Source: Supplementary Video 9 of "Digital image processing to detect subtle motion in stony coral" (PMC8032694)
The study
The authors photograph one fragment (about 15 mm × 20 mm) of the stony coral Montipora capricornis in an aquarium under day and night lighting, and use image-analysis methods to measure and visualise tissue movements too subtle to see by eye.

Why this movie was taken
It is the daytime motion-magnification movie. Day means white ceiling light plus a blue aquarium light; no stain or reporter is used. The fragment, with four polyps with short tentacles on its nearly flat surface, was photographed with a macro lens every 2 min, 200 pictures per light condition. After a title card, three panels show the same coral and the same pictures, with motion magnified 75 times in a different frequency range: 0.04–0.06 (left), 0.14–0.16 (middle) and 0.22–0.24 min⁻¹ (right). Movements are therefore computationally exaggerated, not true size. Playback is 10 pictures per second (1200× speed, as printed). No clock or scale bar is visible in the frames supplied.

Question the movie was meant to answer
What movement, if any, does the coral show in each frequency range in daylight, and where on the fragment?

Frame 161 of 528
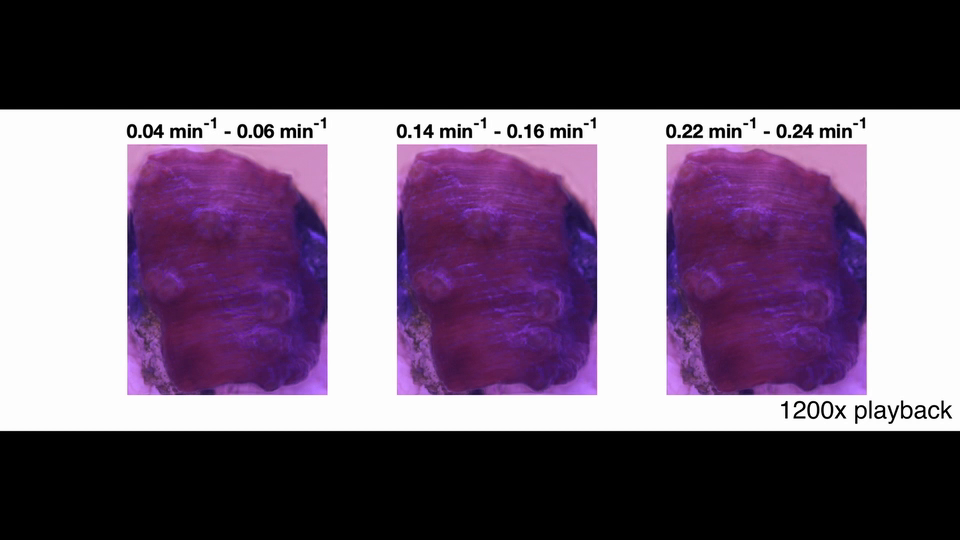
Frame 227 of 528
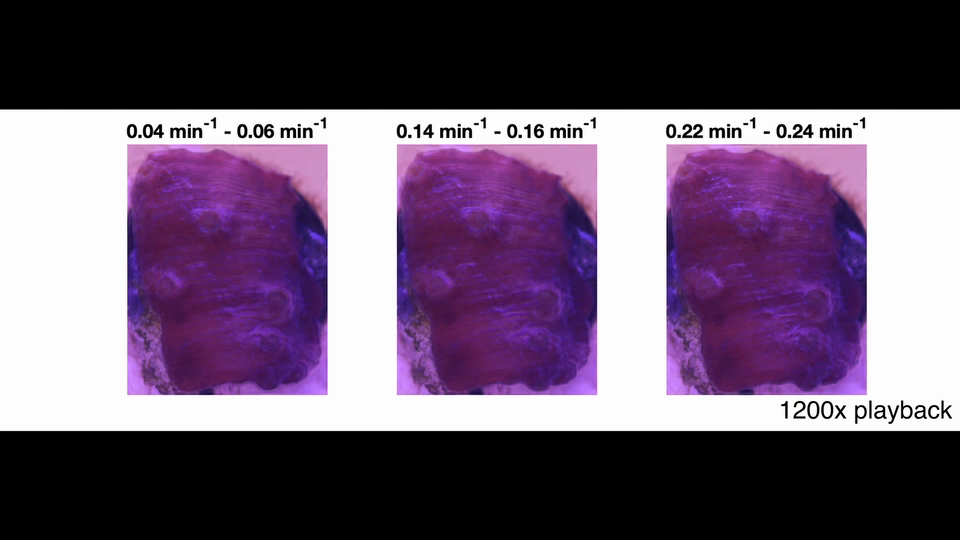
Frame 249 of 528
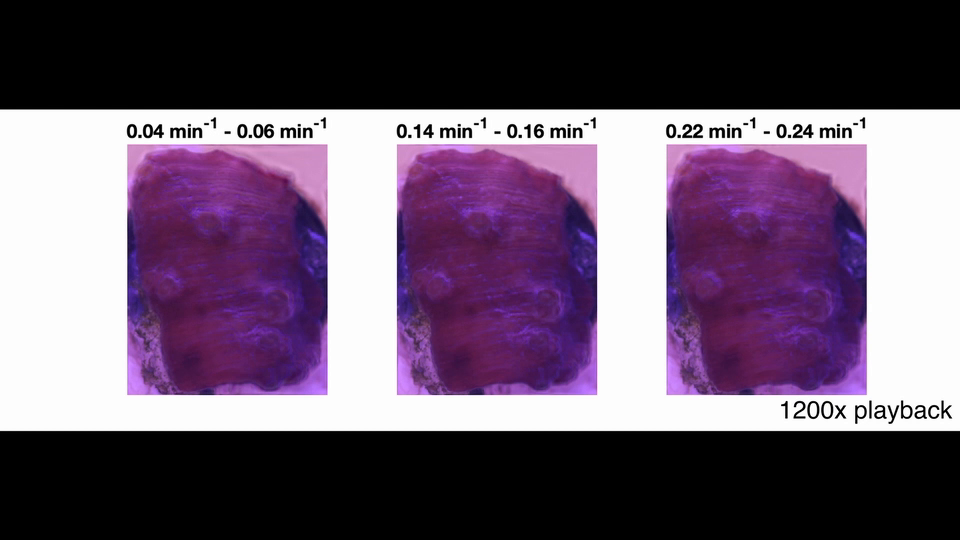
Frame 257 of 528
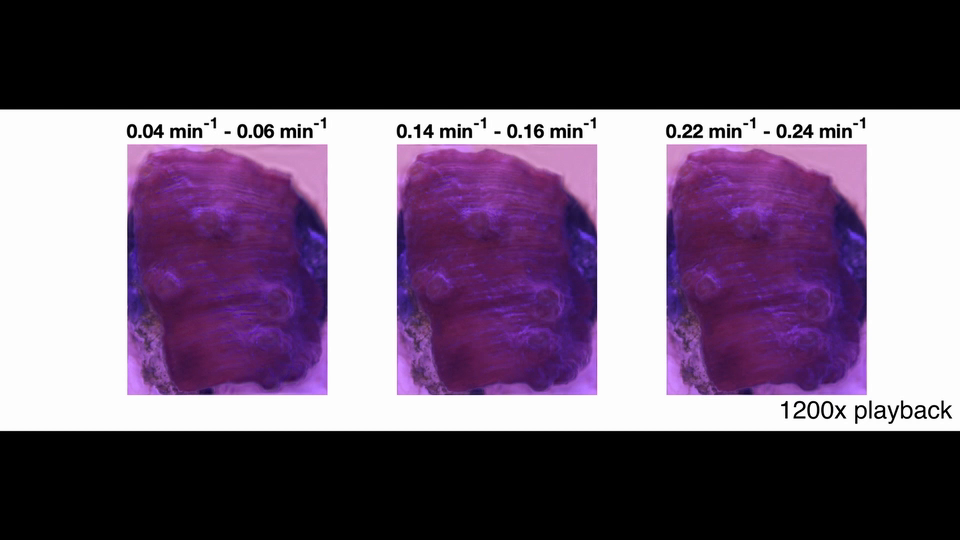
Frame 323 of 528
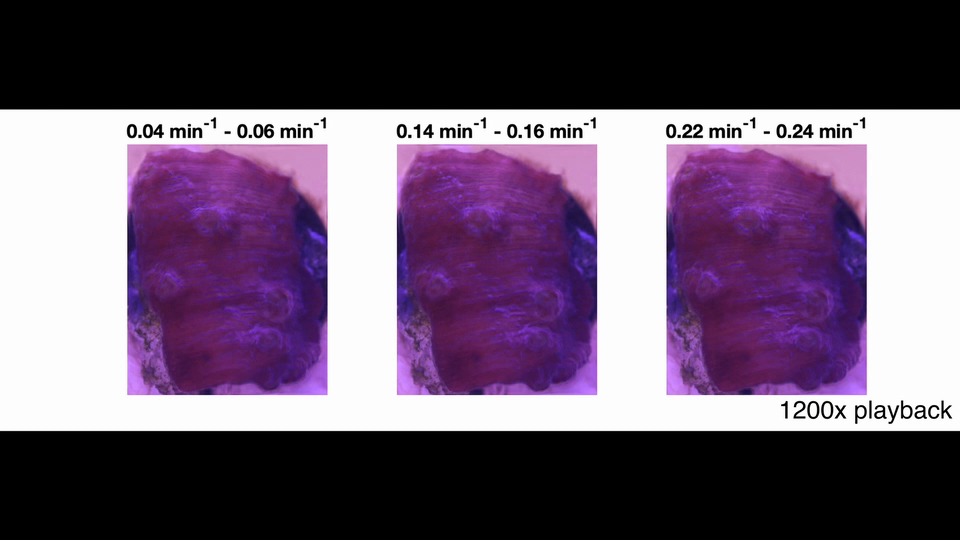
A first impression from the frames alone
Brief, colony-wide polyp pulses in steady daylight. Seen: eight times, the dark oral discs are replaced by paler, fuller domes at all four polyps in one picture, to differing degrees, and are back in the next. The contact sheets show this directly at frames 271 and 453; the other events rest on the notes. Rubble and water stay steady and all three bands agree, so magnification, lamp flicker and focus are poor explanations. Known: cnidarian nerve nets can start spontaneous contraction bursts, and canals connect the calices of this species. Inference: the colony probably makes spontaneous joint contractions, or brief joint inflations, in the daytime. The background mentions only subtle motion, not abrupt coordinated events. An external trigger such as a pump, vibration or passing animal has not been excluded.

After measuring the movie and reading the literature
Coral polyps change shape together, eight times
In a 6.6-hour daytime time-lapse of one stony coral fragment, the polyps changed shape together for a single picture eight times, and weaker similar pictures turned up at night, but what sets these events off, and whether the polyps swell or close, was not tested.

What is untested comes first. Nobody logged disturbances, pictures are 2 min apart, there is one fragment, and my measurement of the flow and strain movies failed. Cause and mechanism are therefore inference.

What is seen is firm. In 8 of 200 day pictures the polyps of this Montipora fragment turn into paler, rounder domes and are back in the next picture. A rule that did not use the first reader's list returned exactly that list in the unmagnified movie and in all three magnified panels. All 40 site-by-event values are positive, though all four polyps individually pass 3 SD in only 4 of 8 events. Leave-one-out matching of the whole pattern separates events (0.65-0.83) from all other pictures (at most 0.40). Background coral, camera position and background light are steady, so magnification, lamp and camera are poor explanations.

How far the event spreads is less firm. The lower-right edge moves outward on average, and tissue between polyps seems to take part, but single-event edge values are small, two non-event pictures show similar rim darkening, and loss of interior texture was not reproduced in the magnified panel.

At night the same pattern appears more weakly in seven of 200 pictures. Only one of these passes the polyp rule, although an average day event would mostly have passed. The events are thus not shown to be confined to daylight, and not shown to be equal at night.

As to meaning, each event lasts under 4 min, with gaps of 16-98 min. A burst started by the colony is my preferred reading (55%); a brief outside knock is the main rival (35%), and the algal tuft is somewhat unusual in two events. Swelling cannot be told from polyps closing.

All five source figures were opened and the supplementary text read. They compare two pictures or pool all of them, and a word search found no contraction, inflation or synchrony; the Discussion was not read in full. The nearest paper opened describes light-driven retraction and slow swelling in Acropora. Repeated joint one-picture events under steady light are what is left as new, a new case of a kind known from memory in other cnidarians. Video at one picture per second with a vibration and flow log, on several fragments, before and after cutting the tissue between polyps, would decide it.

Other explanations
1) Joint reaction to an unseen brief disturbance: about 35%. For: irregular timing, ceiling light worked by hand and a circulation pump in the tank (Methods), no log. Against: background light steady, algal tuft not consistently displaced. But the tuft is unusual in two events (183 and 191, percentiles 0.95 and 0.86; others 0.06-0.67), so a knock is not excluded. 
2) Passive bending by flow: under 5%. Polyps dome and the average outline moves outward on several sides rather than one way. 
3) Focus, exposure or camera shift: about 3%. For: fragment sharpness falls in 8 of 8 (-1.6 to -5.0 SD) and rubble sharpness falls in events 34 and 92 (-2.9, -2.0). Against: rubble is -1.3 to +1.3 in the other six, background within 1.5 SD, shift at most 0.04 px. 
4) Motion magnification or compression: under 1%; present in unmagnified pictures. 
5) Independent polyps coinciding: negligible; no other picture has 2 of 5 sites over threshold in the left panel.

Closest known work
Nearest paper opened: PMC7316744 (passages read), Acropora muricata under light-sheet. Same: small-polyp stony coral; polyps retract, and tissue swells by seawater influx in the first 10-20 min of settling. Differs: driven by strong light or handling, and slow. Left as new: repeated, one-picture, joint events under steady light in Montipora. 
PMC8032694 (source, opened): same pictures, pooled motion; mentions coenosarc waves. 
Seen only as search abstracts, not opened: PMC7287070 (neuropeptides and polyp contraction, Euphyllia); PMC10243894 (polyp-canal systems); PMC11753679 (periodic movement in a solitary coral); PMC4659590 (gastrovascular flow and stolon pulsation in a hydroid). 
From memory, untested: colonial conduction and spontaneous contraction are classical topics in corals and other anthozoans.

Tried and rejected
Whole-frame difference in Movie 1 does not single out the events. Top-edge and top-right-edge position are not reliable: 0.23 px (4.7 SD) in event 168 at the top edge but 2.1 SD or less in the other seven, and negative at the top right in two events; top-left rim darkening reaches only 2.8 SD, and non-event picture 95 reaches 3.0. Loss of interior texture is not shown in the magnified panel: only 3 of 8 events (100, 119, 183) are among its ten lowest pictures. A daytime-only reading and, on re-check, my statement that the night test was simply too weak: an average day event would just pass, so night events, if real, are smaller. My earlier report also left night picture 17 out of the list and gave six. Flow and strain measurement failed. Four literature searches only.

